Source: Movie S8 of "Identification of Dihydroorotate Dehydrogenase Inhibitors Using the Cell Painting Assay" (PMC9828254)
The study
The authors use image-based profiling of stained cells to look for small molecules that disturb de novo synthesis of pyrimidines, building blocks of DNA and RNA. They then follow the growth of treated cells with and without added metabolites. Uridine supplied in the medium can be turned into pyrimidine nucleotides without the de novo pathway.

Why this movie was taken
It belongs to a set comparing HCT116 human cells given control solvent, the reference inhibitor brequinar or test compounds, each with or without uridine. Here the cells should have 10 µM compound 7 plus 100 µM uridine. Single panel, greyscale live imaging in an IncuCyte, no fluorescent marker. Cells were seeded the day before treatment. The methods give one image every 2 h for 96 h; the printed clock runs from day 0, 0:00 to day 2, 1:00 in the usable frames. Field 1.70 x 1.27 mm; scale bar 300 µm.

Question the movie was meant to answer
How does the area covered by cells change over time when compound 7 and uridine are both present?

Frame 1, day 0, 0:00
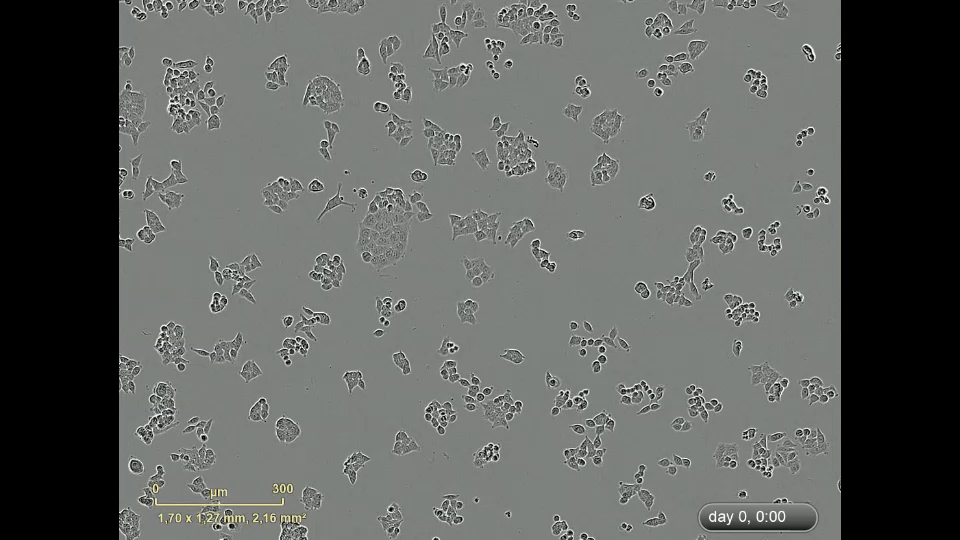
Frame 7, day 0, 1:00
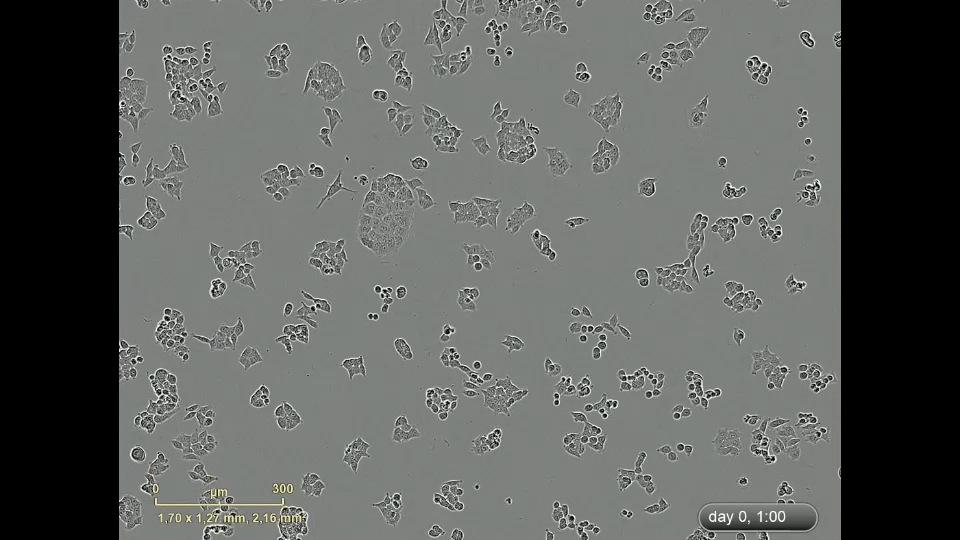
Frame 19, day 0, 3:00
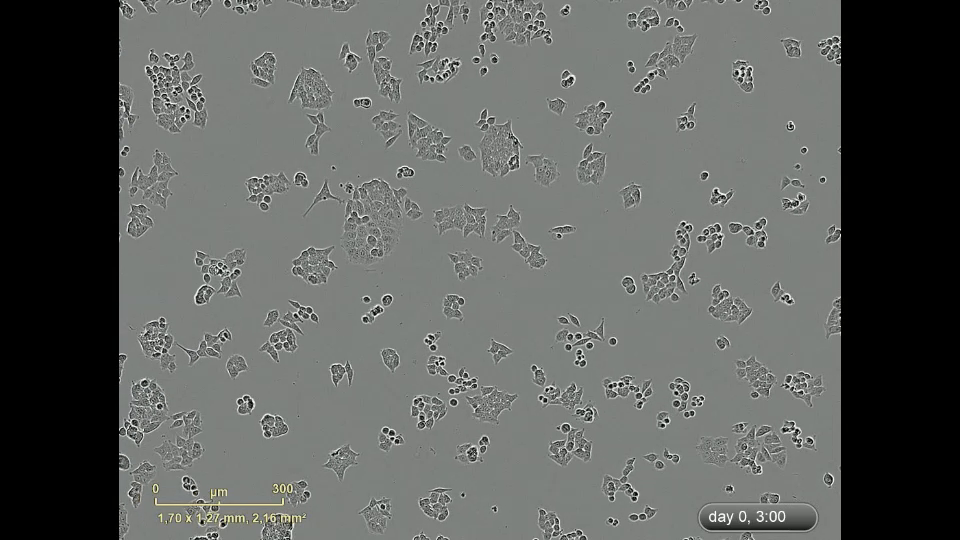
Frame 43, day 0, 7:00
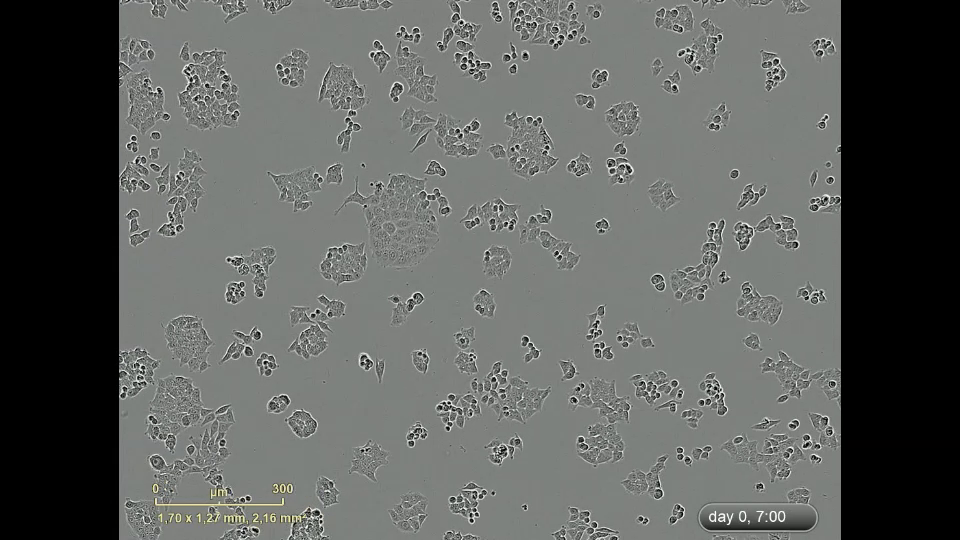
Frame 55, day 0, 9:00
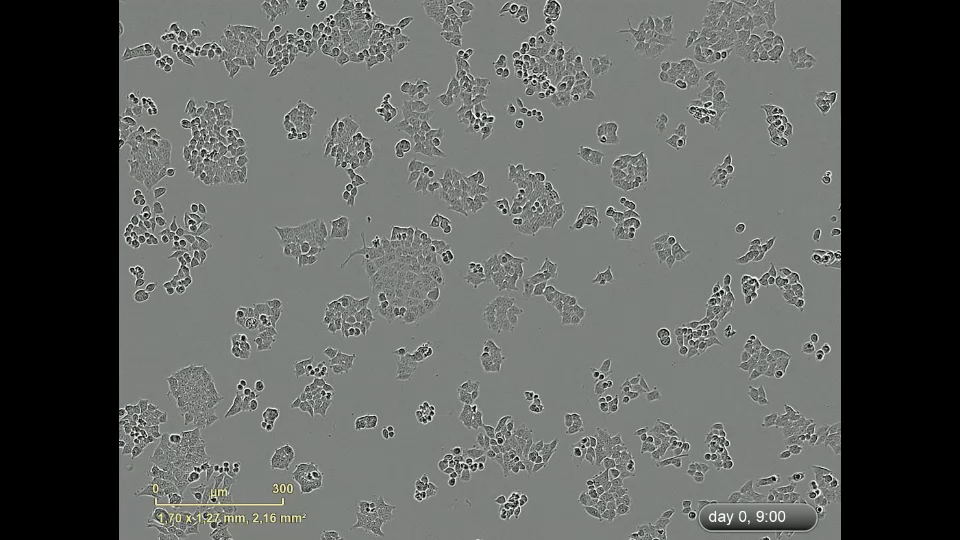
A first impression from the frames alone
A long-lived granular body opens a clear, swelling compartment inside a living epithelium. Seen: a bubbly, granular body sits in the island from the start and stays with it while the neighbours flatten around it. A clear round space appears inside it at about frames 146-151, then enlarges until the granules form only a rim or a cap on one side. It is still there at the end, at roughly 35-40 µm by the earlier notes. Established: a dying cell normally shrinks, fragments or is shed within hours, so two days of retention with late swelling is not typical of debris. Inference: it could be a cell engulfed by a neighbour in a growing entotic or phagocytic vacuole, a giant vacuolated cell, or a small lumen or dome into which the surrounding cells pump fluid. It is a single example, so no link to compound 7 or uridine can be claimed.

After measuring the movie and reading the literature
A bubbly cell body becomes one swelling vacuole
In one movie of a growing sheet of human colon cancer cells, one round body packed with small bubbles stayed in the sheet for two days while a single clear space opened in it and grew to about 41 micrometres across.

What cannot be tested comes first: this film has no membrane, nuclear or viability marker and no z-section, so the nature of the body is inferred. It is one body in one movie.

What is seen is clear. A round, bubbly body about 30-35 µm wide sits in a small island at the first frame and was followed in 50 of 50 distinct images, through three jumps of the whole field. At about f142-148 one clear disc appears in it. The disc measures 27-29 µm at f154-172, stays near 30 µm until f226, then reaches 33 µm by f232-244 and 41-43 µm at f280-292. Fits at f148, f184 and f298 fall low, the last plainly a fit failure. The granules end as a cap, with a dark crescent opposite. None of 250 random sites exceeded 18.2 µm, though a targeted search found gaps between cells that gave discs up to 39 µm. Identification therefore rests on the tracked history, rim and granules, not on size.

The label needs correcting. First, middle and last images match, by eye, the 24, 48 and 72 h panels of the 'compound 2 + uridine' row in Fig. S7, not compound 7. The body thus spans about 24 to 72 h after treatment. Its ring is visible in the printed 72 h panel, unremarked in the text I searched.

My explanation, at about 60%, is a vacuole inside a heavily vacuolated cell or inside a host that had engulfed a neighbour. A lumen between cells (25%) or debris (12%) remains possible. Vesicle fusion, fluid content and cause are untested.

The reader's argument from two-day retention is weaker than stated. In attached A431 and MCF7 cells, entosis affects 1.5-2% of cells and its last stage lasts over 24 h with debris visible (PMC5624876, opened). Giant single vacuoles are also described in cells with disrupted actin (PMC11542918, not opened). What is left as possibly new is the late enlargement inside a growing sheet, in this one body.

No similar body was seen in 5 other movies, but the screen hit the known one in at most 8 of 14 sampled images and only up to 12 candidates per movie were viewed. That is weak evidence of absence. No link to compound or uridine can be made. The event is real, probably ordinary, and of modest interest.

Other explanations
(a) Late entosis or engulfment (about 25%, included above). For: granular contents in a rimmed compartment with a crescent. PMC5624876 reports a crescent outer nucleus and a last stage over 24 h. Against: entry not seen; swelling not in the passages read; the crescent here is not shown to be a nucleus.
(b) Small lumen or dome between cells, with trapped debris (about 25%). For: spherical swelling, fastest late as the sheet closes. Against: the space opens inside a pre-existing round body and keeps its own rim. Needs a junction or apical marker; cannot be run.
(c) Dead debris or a bubble on or in the sheet (about 12%). For: nothing proves life. Against: it moves with its island and its outline deforms. Needs a z-section or viability dye; cannot be run.
(d) Focus or compression effect (about 3%). Against: growth from f154 to f292, resolved neighbours, 0 of 250 random sites above 18.2 µm.
(e) Drug effect: untestable from one body.

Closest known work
Nearest paper opened: PMC5624876 (passages), entosis in attached A431 and MCF7 cells, 1.5-2% of cells, stages of about 1, 7, 3, 3 and over 24 h; 13 MCF7 cells filmed. Same: rounded compartment with degrading contents kept a day or more in a cultured tumour sheet. Differs: entry was filmed, other cell lines. Left as possibly new: late enlargement of the clear space to about 41 µm, in 1 body, with identity unproven.
Not opened: PMC11542918 (abstract opening only), giant unilocular vacuole by a macropinocytosis-like process in cells with disrupted actin; same form, different setting. PMC7822940, pH of entotic vacuoles. PMC10907354, review: crescent host nucleus and large entotic vacuole.

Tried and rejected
Threshold segmentation and a radial edge score failed, locking onto specks and halos; unused. A check returned nothing; rerun with fewer control sites as a check. The first template screen found nothing even in the main movie, so its zeros were discarded. The loosened template was unspecific: up to 756 pixels outscored the target in one image. Adding the disc fit gave 27 discs of at least 25 µm in the main movie, only 8 on the target, and 5, 25, 5, 7 and 24 in other1, 2, 3, 5 and 7, up to 39 µm. Those shown look like gaps, rounded clusters or plain sheet, so disc size alone does not identify such a body. That also qualifies the 250-site control: random sites rarely land on gaps. A folder from a sixth movie (other6), never opened by me, appeared; it was left unread because the limit was five. The compound 7 label was rejected on Fig. S7. Searches for lumens in colon cancer cells and HCT116 vacuoles returned nothing close.

